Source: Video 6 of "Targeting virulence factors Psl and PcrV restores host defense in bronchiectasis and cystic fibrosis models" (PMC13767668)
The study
The authors embed P. aeruginosa in agarose beads (sieved to about 40-100 µm), deliver them into mouse lungs through the mouth and throat, and use intravital microscopy of the living, anaesthetised, ventilated mouse to watch how immune cells behave around the beads at different times after infection.

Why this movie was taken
It is one of a series following alveolar macrophages, the resident phagocytes of the air spaces, at set times after bead infection; this one is at 72 hours, in a wild-type mouse. Blue: alveolar macrophages, labelled with the phagocytic dye PKH26 given into the airways 5 days before infection. Green: fluorescent P. aeruginosa in the bead. Neutrophils and other cells are not labelled. Single panel, spinning-disk confocal, 10x objective; the methods give z-stacks 50 µm deep in 5 µm steps. The printed clock (h:min:s) runs from 0:00:00 to 1:05:04 over 150 frames, about 26 s apart. Scale bar 50 µm.

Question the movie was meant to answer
At 72 hours after infection, where are the alveolar macrophages relative to the bead, and how, if at all, do they move?

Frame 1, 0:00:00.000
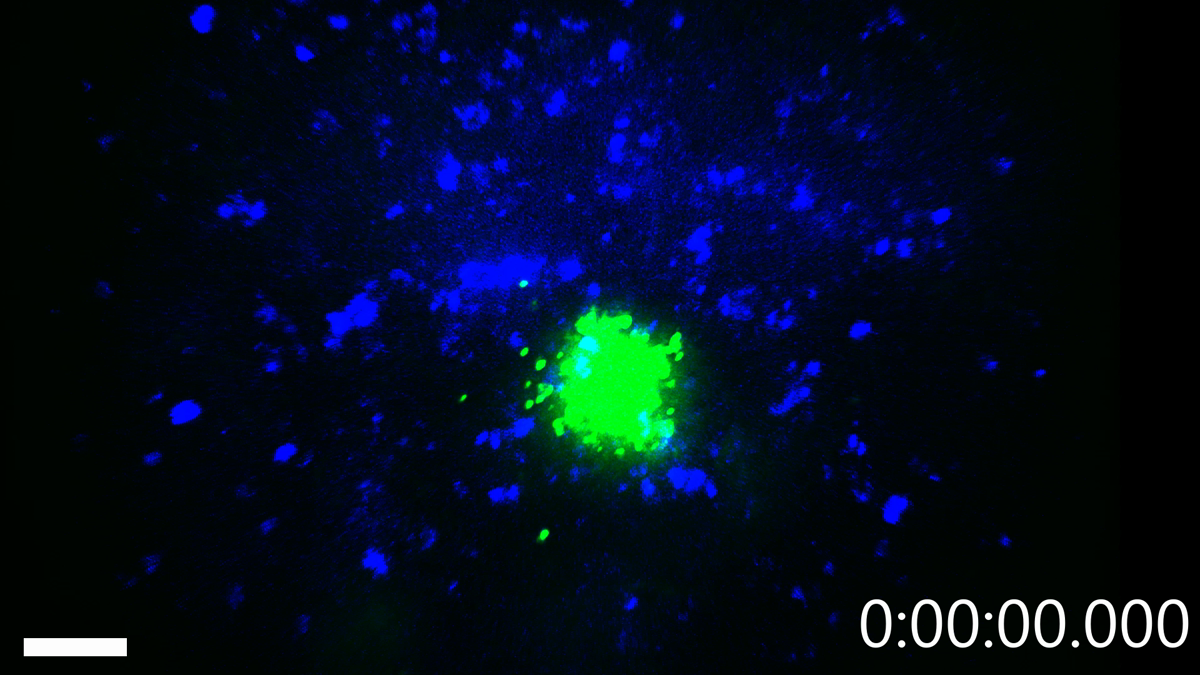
Alveolar macrophages live on the air-space surface, where they clear inhaled particles and microbes. Some intravital work finds them crawling between alveoli (PMC7905207); other work finds adherent, sessile cells (PMC12890529). Here they face a target too large for one cell to engulf: *P. aeruginosa* held in agarose, roughly 60-70 µm across with its lobes, which lets the bacteria persist much as aggregates do in chronic airway infection. The experiment asks whether, three days in, these resident cells gather at the bead, patrol or stay put.

The bacteria still fluoresce strongly as a dense mass with lobed edges, probably microcolonies growing at the agarose margin. Small bodies a few micrometres long lie just outside it, too big for single bacteria; they could be shed clusters or bacteria inside unlabelled phagocytes such as neutrophils.

PKH26-labelled macrophages are spread through the surrounding tissue, singly and in small clumps, with one elongated group a few tens of micrometres from the bead. A few PKH26 patches overlap the bead's edge, suggesting contact, though cells at another depth could look the same. The macrophages therefore do not form a closed shell around the bead. The smallest PKH26 specks may be cell fragments or out-of-plane parts of cells, and dye released by dying cells could have passed to other phagocytes. One frame cannot show whether any cell is moving.

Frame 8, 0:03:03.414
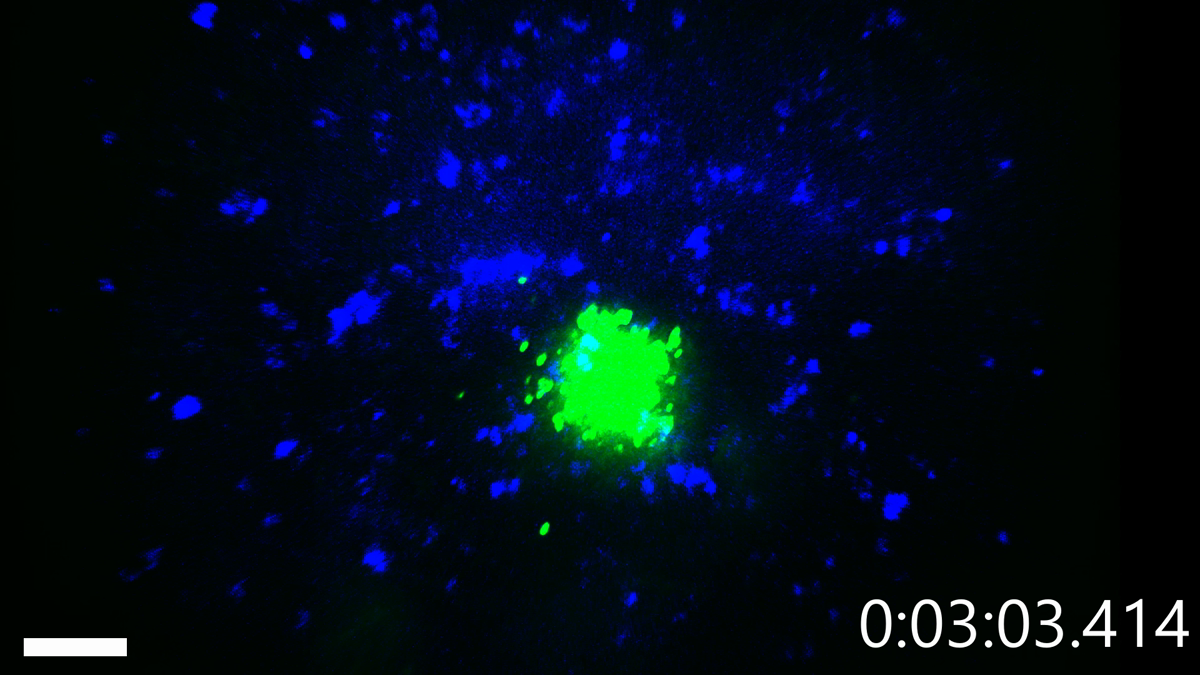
The alveolar macrophages hold their places over these three minutes: the clumps, the elongated group near the bead and nearly all single cells keep the same neighbours, and none visibly advances on the bead or leaves it. The field shifts by about 1-2 µm, bacteria included, which is lung movement rather than crawling. The one exception is a PKH26 speck about 6 µm across, over 100 µm from the bead, that comes about 5 µm nearer a compact macrophage; it could be a small moving cell or only the part of one that is in focus.

Elsewhere, PKH26-labelled alveolar macrophages crawled at about 0.5 µm per minute, rising to about 1 after inhaled nanoparticles (PMC12594175). Three minutes therefore cannot exclude ordinary patrolling, which would cover only 1-3 µm.

The PKH26 patches overlapping the bead keep their positions on it, which fits macrophages attached there but does not prove contact. The small bacterial bodies outside the bead also stay fixed relative to it, so carriage inside actively crawling neutrophils now looks less likely; anchored microcolonies, or bacteria held by stationary phagocytes, remain possible.

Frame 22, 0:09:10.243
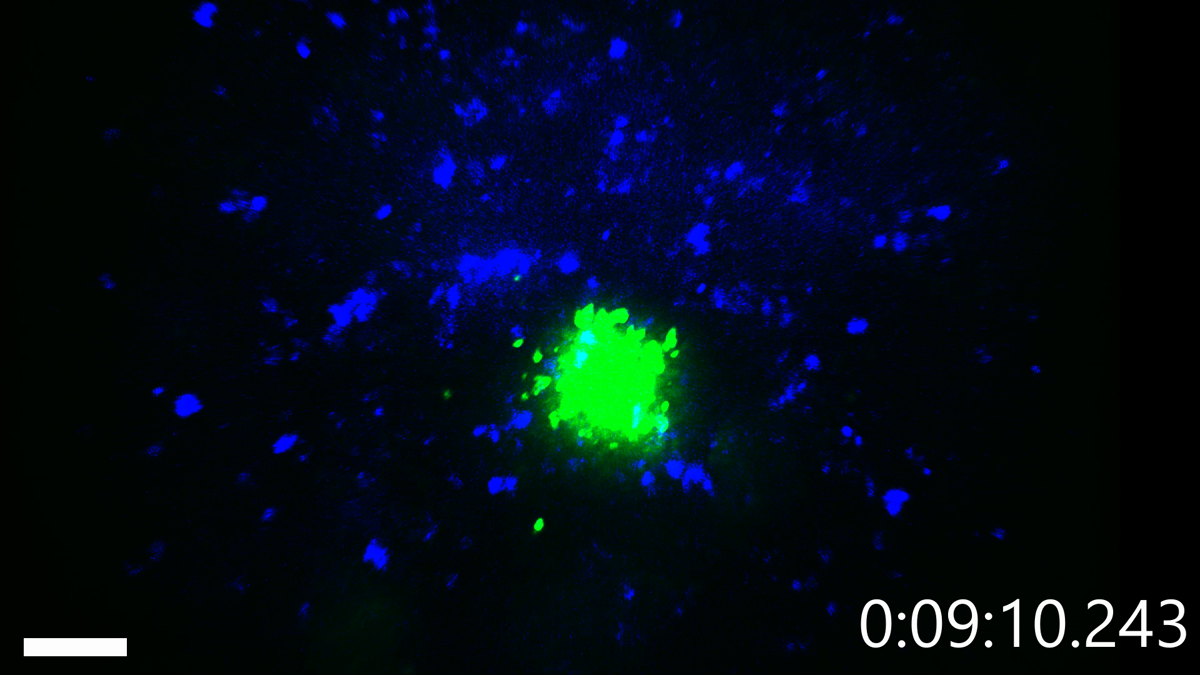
The alveolar macrophages remain sessile for a further six minutes: the clumps and the elongated group near the bead keep their neighbours, and no cell makes sustained progress toward the bacteria. The tissue shifts by about 1-2.5 µm, unevenly across the field, as living lung would when it deforms. The PKH26 speck beside the distant compact macrophage wanders: it comes within about 9 µm of that cell by five to seven minutes, then a similar speck lies 15-18 µm away by nine minutes. It could be one small motile cell or different cell parts passing through focus, so I would not call it patrolling. The PKH26 patches on the bead persist, making sustained attachment more plausible than a passing encounter, though overlap in depth remains possible.

One tiny isolated bacterial body is an exception to the earlier stillness: it creeps roughly 4 µm farther from the bead, at under 1 µm per minute. Nearby macrophages shift about 3 µm the same way relative to cells around them, so local stretching probably explains part of it; a slow unlabelled phagocyte or displacement in exudate could explain the rest. Its brightness falls, recovers and falls again, which suggests changing depth rather than killing. The main bacterial mass shows no clear dispersal.

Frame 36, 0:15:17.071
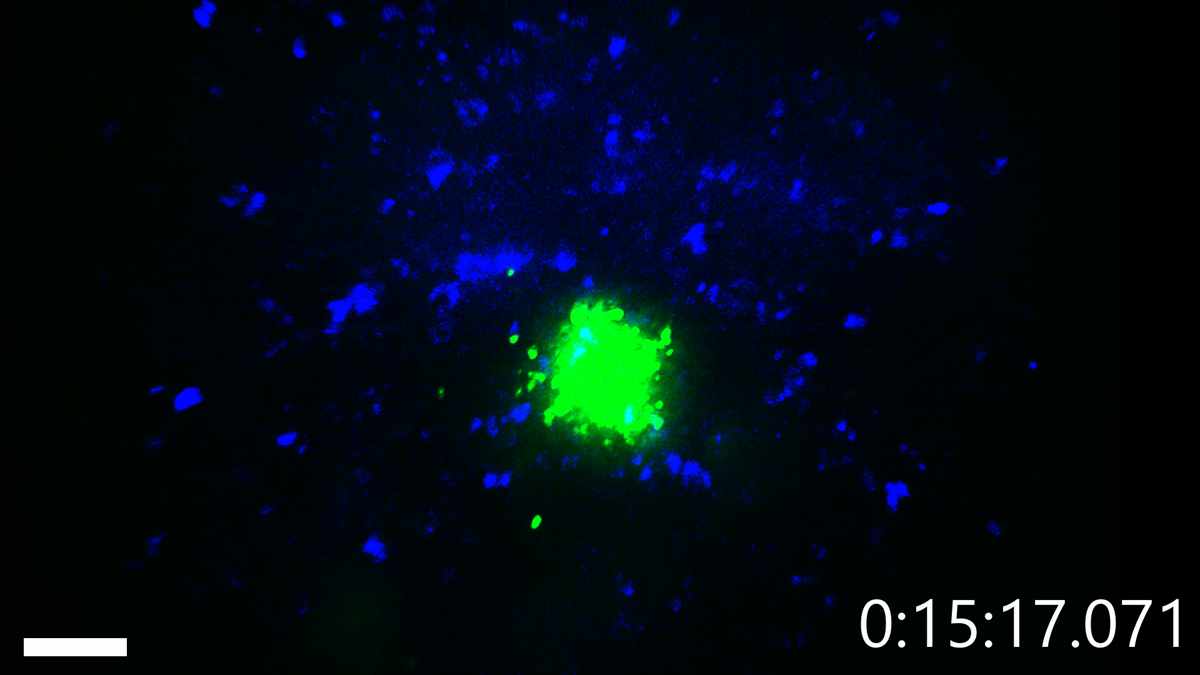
Alveolar macrophages remain sessile: the elongated group, the clumps and the cells overlapping the bead keep their arrangement, while the lung carries cells along by about 2 µm and the bead by 3 µm. One compact macrophage, just over 100 µm from the bead's edge, ends about 6 µm nearer a larger macrophage than it was at nine minutes. Half of that only undoes a 3 µm shift the other way shortly before nine minutes, and the larger cell's outline is also changing as it dims. Local tissue deformation explains this as well as crawling does. The cell barely approaches the bead, so nothing here looks like recruitment. A few other isolated cells change outline without travelling, perhaps extending or withdrawing processes.

The isolated bacterial body's outward creep slows to about 2 µm over these six minutes, and the other outlying bodies move with the tissue; that makes active transport less likely. One body beside the bead stays against a small PKH26 patch, compatible with a macrophage holding or having ingested bacteria, though overlap in depth is possible. The main bacterial mass is not visibly broken up.

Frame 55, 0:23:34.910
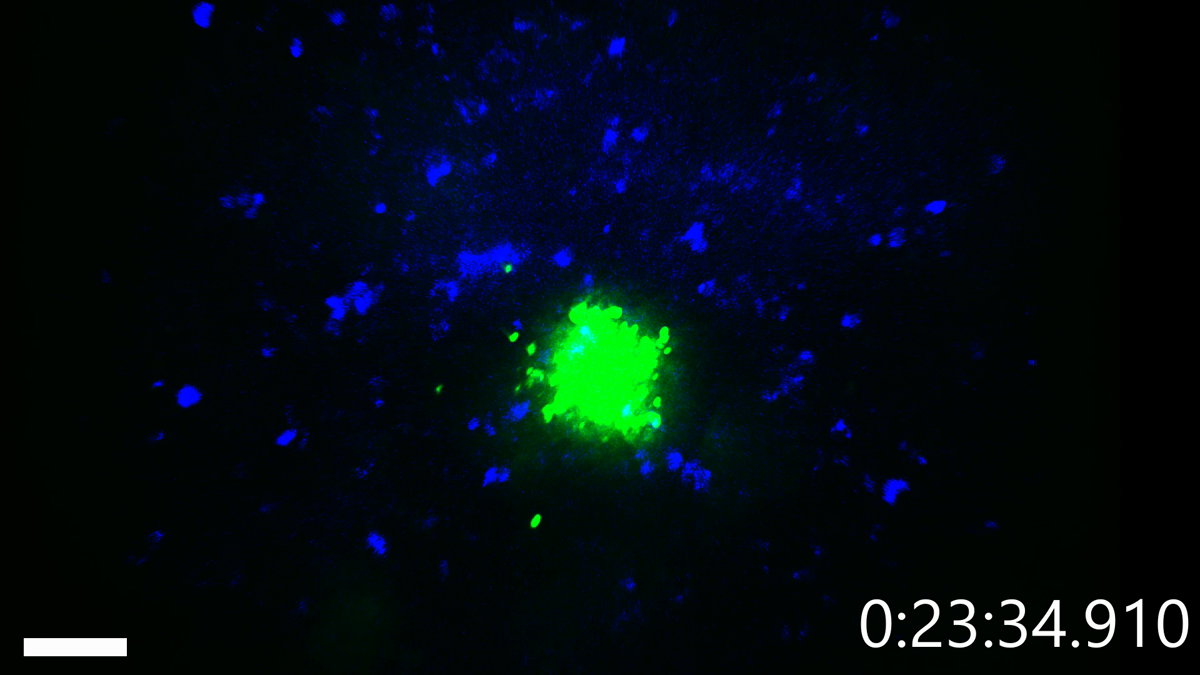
The alveolar macrophage population stays sessile for another eight minutes. The elongated group, the clumps around the bacteria and the PKH26 patches overlapping the bead keep their arrangement, with only a 1-2 µm tissue shift. The compact macrophage that had ended nearer its larger neighbour now rounds up and lies about 4 µm farther from it again, close to their starting separation. This back-and-forth with no net travel argues against migration; small shape changes and local stretching of the lung are enough to explain it, and the cell comes no closer to the bacteria. A few others round up or change outline in place, so some cells may be reshaping without travelling. Cells dim across the field, compact ones and haze included, which points mainly to bleaching of PKH26 rather than death.

A tiny bacterial body stays at the edge of the elongated group, and its signal intermittently coincides with PKH26. Those macrophages may be holding or have ingested it, but its persistent fluorescence gives no evidence of digestion. The main bacterial mass is not visibly broken up, so these cells are neither converging on it nor visibly dismantling it on this timescale.

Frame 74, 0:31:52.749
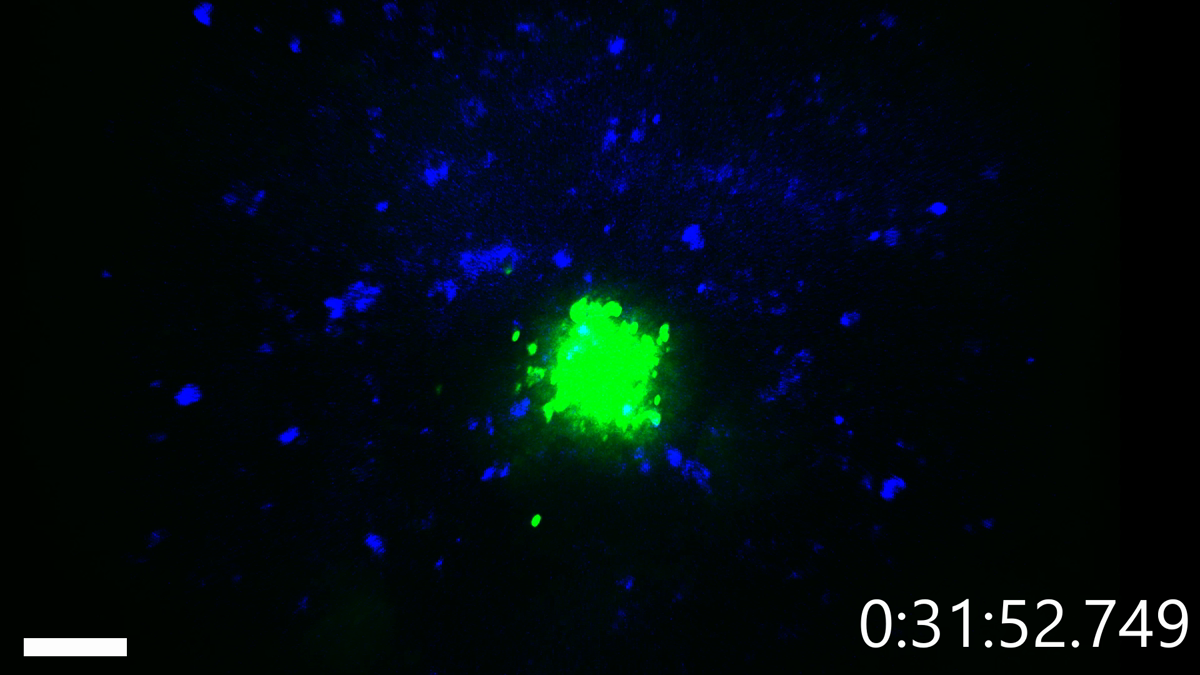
The alveolar macrophages remain sessile through another eight minutes. The elongated group, the clumps and the PKH26 patches overlapping the bead keep their positions relative to the bacteria, and no cell is recruited to the bead or leaves it. Some change outline in place: one macrophage beyond the bead becomes more compact, and a small pair on the far side separates more clearly. These changes could reflect limited membrane activity without crawling, although PKH26 is still fading across the whole field, so the outer parts of cells may simply drop out of view.

The tiny bacterial body beside the elongated group weakens near 0:29 while staying in place, and has only partly recovered by the end of this interval. Killing inside a macrophage could begin this way, but another isolated bacterial body fades, recovers and fades again. Changing depth is therefore the safer explanation. The main bacterial mass keeps its outline, but its core is saturated, so modest killing or growth inside could go unseen. The resident macrophages show no measurable clearance of it.

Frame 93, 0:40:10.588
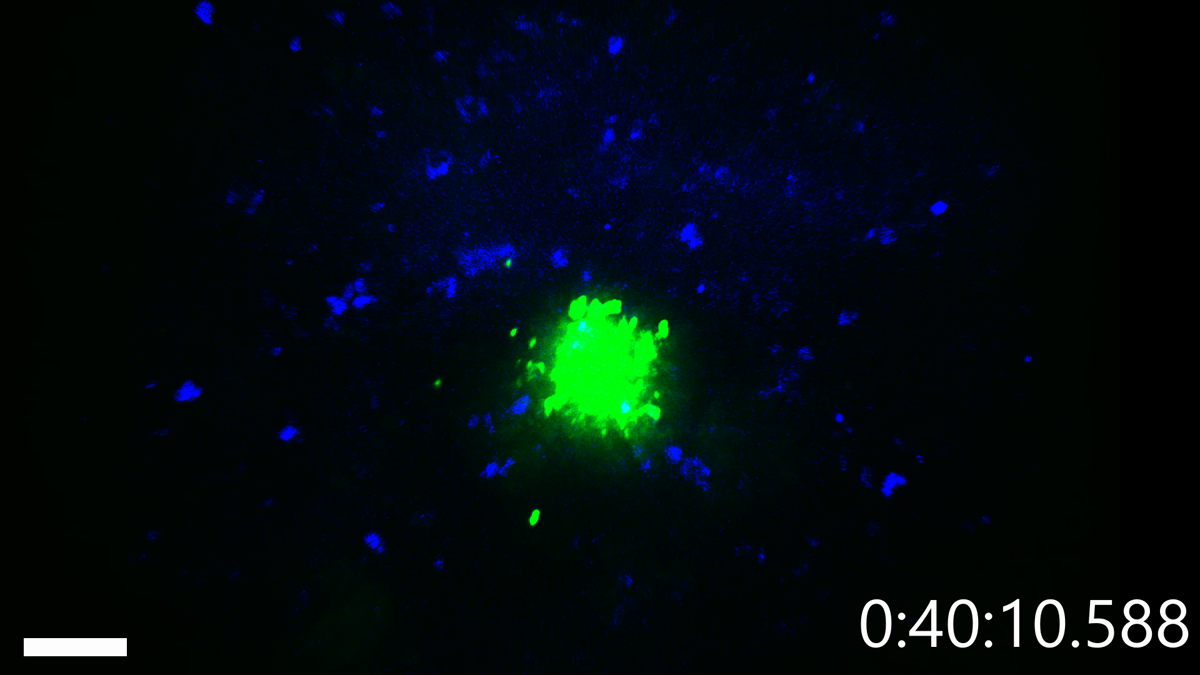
The alveolar macrophages stay sessile through a further eight minutes. The elongated group, the neighbouring clumps and most PKH26 patches overlapping the bead keep their arrangement, while the tissue shifts by only 1-2 µm. At the 0.5-1 µm per minute reported for alveolar macrophages elsewhere (PMC12594175), a cell heading for the bead would have covered 20-40 µm by now. Forty minutes without net recruitment therefore argues against these labelled cells following an effective chemotactic gradient, though the movie cannot say whether they lack the signal, cannot respond or are held by adhesion. Some clumps change outline in place, and a clump beyond the elongated group looks more divided into separate lobes. Modest reshaping could do this, but fading dye would also leave only a clump's brightest parts.

The tiny bacterial body beside the elongated group brightens again within about a minute and stays visible at the same site, and the isolated body also regains signal. Their recovery weakens killing as the reason for the earlier fading. The main bacterial mass persists without clear erosion.

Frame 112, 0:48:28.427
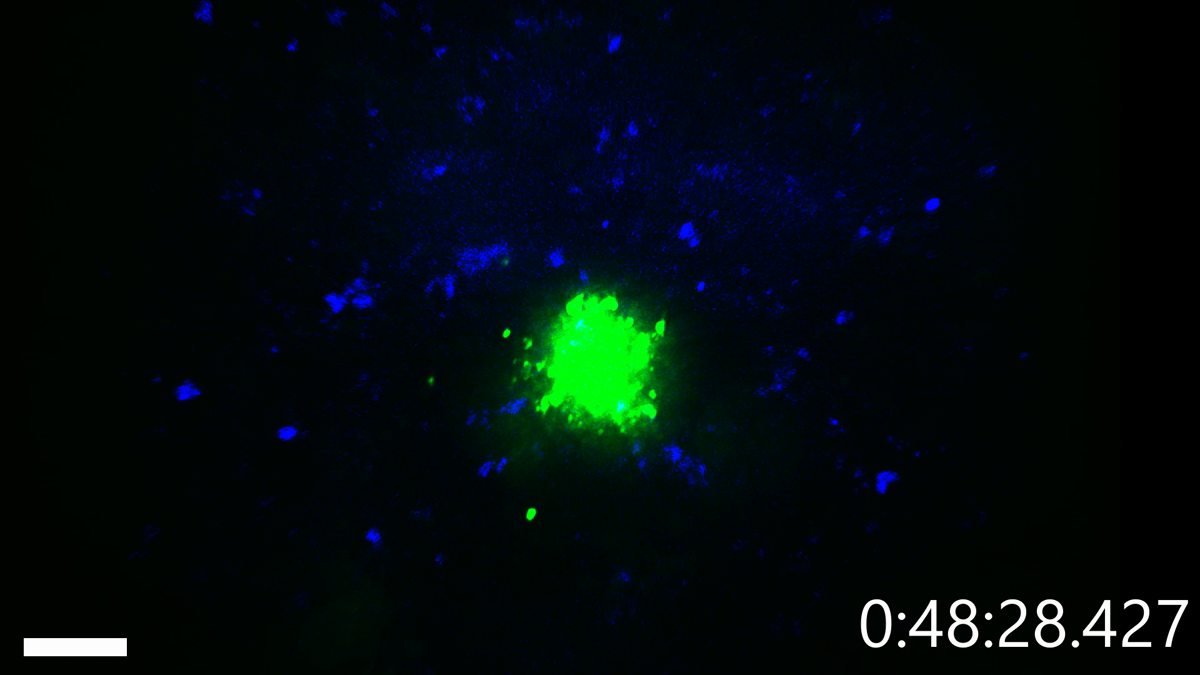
The alveolar macrophages remain sessile for another eight minutes, neither gathering at the bead nor leaving it. The elongated group and surrounding clumps keep their neighbours, and the PKH26 patches overlapping the bead persist at the same sites, making brief patrolling contacts unlikely. The lung itself deforms slightly: the bead and the cells on one side shift about 2 µm while those on the other side move less than 1 µm, so these displacements are not crawling.

One macrophage clump beyond the elongated group gradually fades to a faint, grainy patch without travelling. Death with loss of dye is possible for one clump, but PKH26 is falling in nearly all cells and in the haze between them, favouring bleaching, perhaps with some change of depth. A patch beside the bead becomes fainter and more elongated, possibly by modest spreading.

The bacterial body at the elongated group fades again in place after about three minutes, and the isolated one dips and partly recovers. Their earlier recovery argues against reading this as killing. The main bacterial mass shows no clear loss.

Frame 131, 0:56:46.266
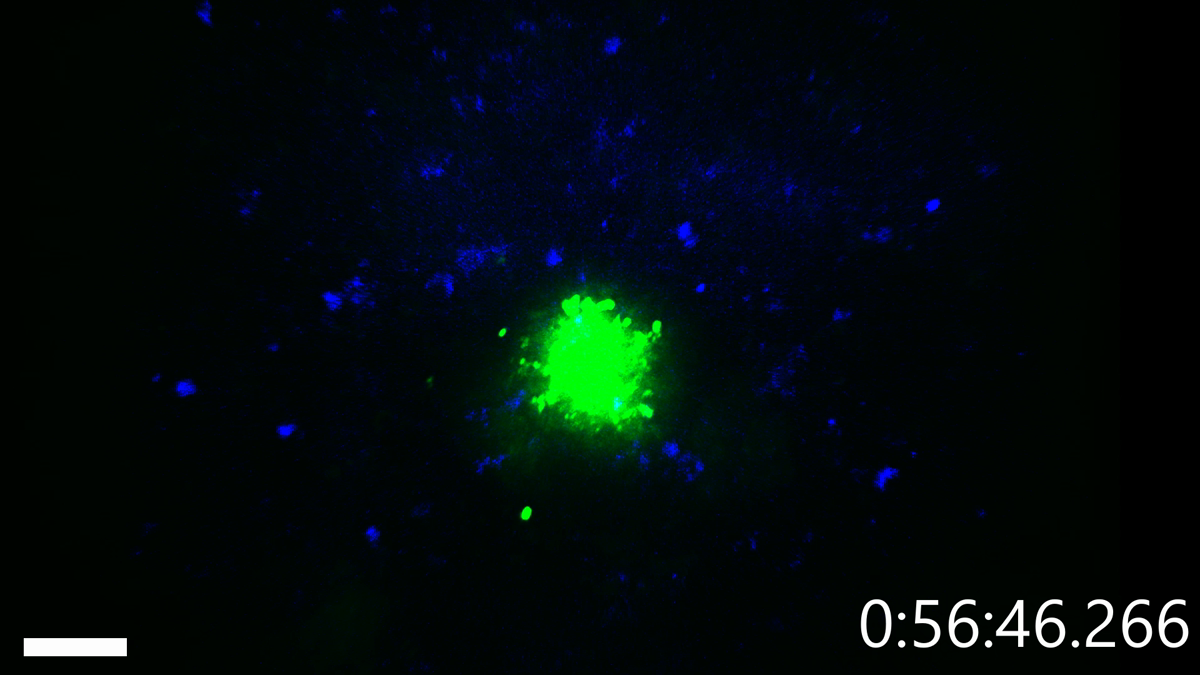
The alveolar macrophages stay sessile for another eight minutes. The compact single cells, the elongated group and the PKH26 patches overlapping the bead keep their neighbours, while lung and bacteria shift by only about 1-2 µm. Nearly an hour without recruitment or departure fits settled, adherent cells better than a pause between patrols, although nothing here shows what holds them.

Part of the clump beyond the elongated group fades and turns grainy, as do the elongated group and several distant cells, while compact macrophages that began brighter remain distinct. In-place fading shared across the field fits bleaching of PKH26, with some change of depth, better than cell death.

The bacterial body at the elongated group brightens, fades, brightens and fades again within minutes. This repeated reversal further weakens killing as an explanation and suggests it moves in and out of focus. The main bacterial mass keeps its outline, though saturation of its core still leaves changes inside it hidden.

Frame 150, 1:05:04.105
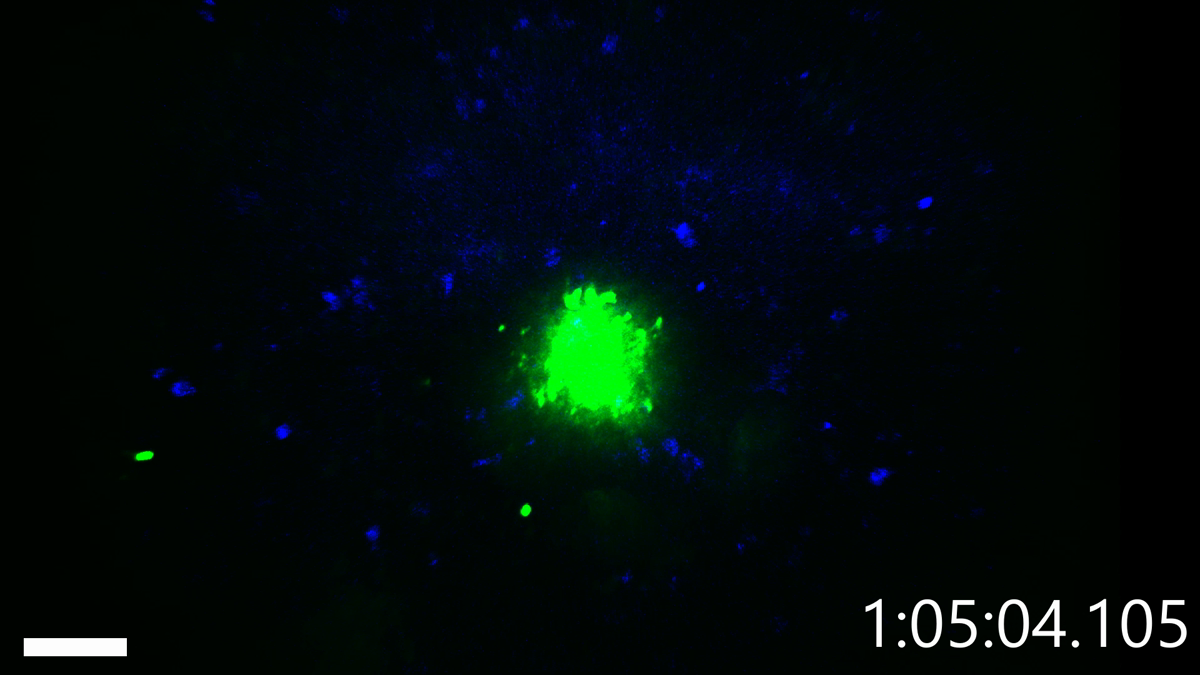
The alveolar macrophages remain sessile to the end: the cells I can still follow keep their neighbours, and shifts of about 2 µm on one side of the bead against less than 1 µm on the other fit lung deformation. Over 65 minutes, these labelled cells neither converge on the bead nor patrol widely. The elongated group has nearly faded in place; most cells retain only about a third of their starting PKH26 signal, as bleaching would produce.

Bacteria now appear at a new site about 200 µm from the bead, as a bright, elongated body roughly 9 µm long. It is absent just after 1:00 and fully present at 1:01, with no visible track from the bead, then stays, drifting only about 4 µm. In the same image a small PKH26 fragment beside the nearest bright macrophage becomes larger and brighter and stays so. A local shift in depth could bring both into view at once. The body is too large for one bacterium and overlaps no PKH26 signal, so it is probably a cluster in airway fluid or bacteria inside an unlabelled phagocyte, perhaps a neutrophil. It does not demonstrate shedding from this bead. The main mass's marginal lobes look slightly trimmed, but gradual dimming of the fluorescence since the start would trim them in the same way.

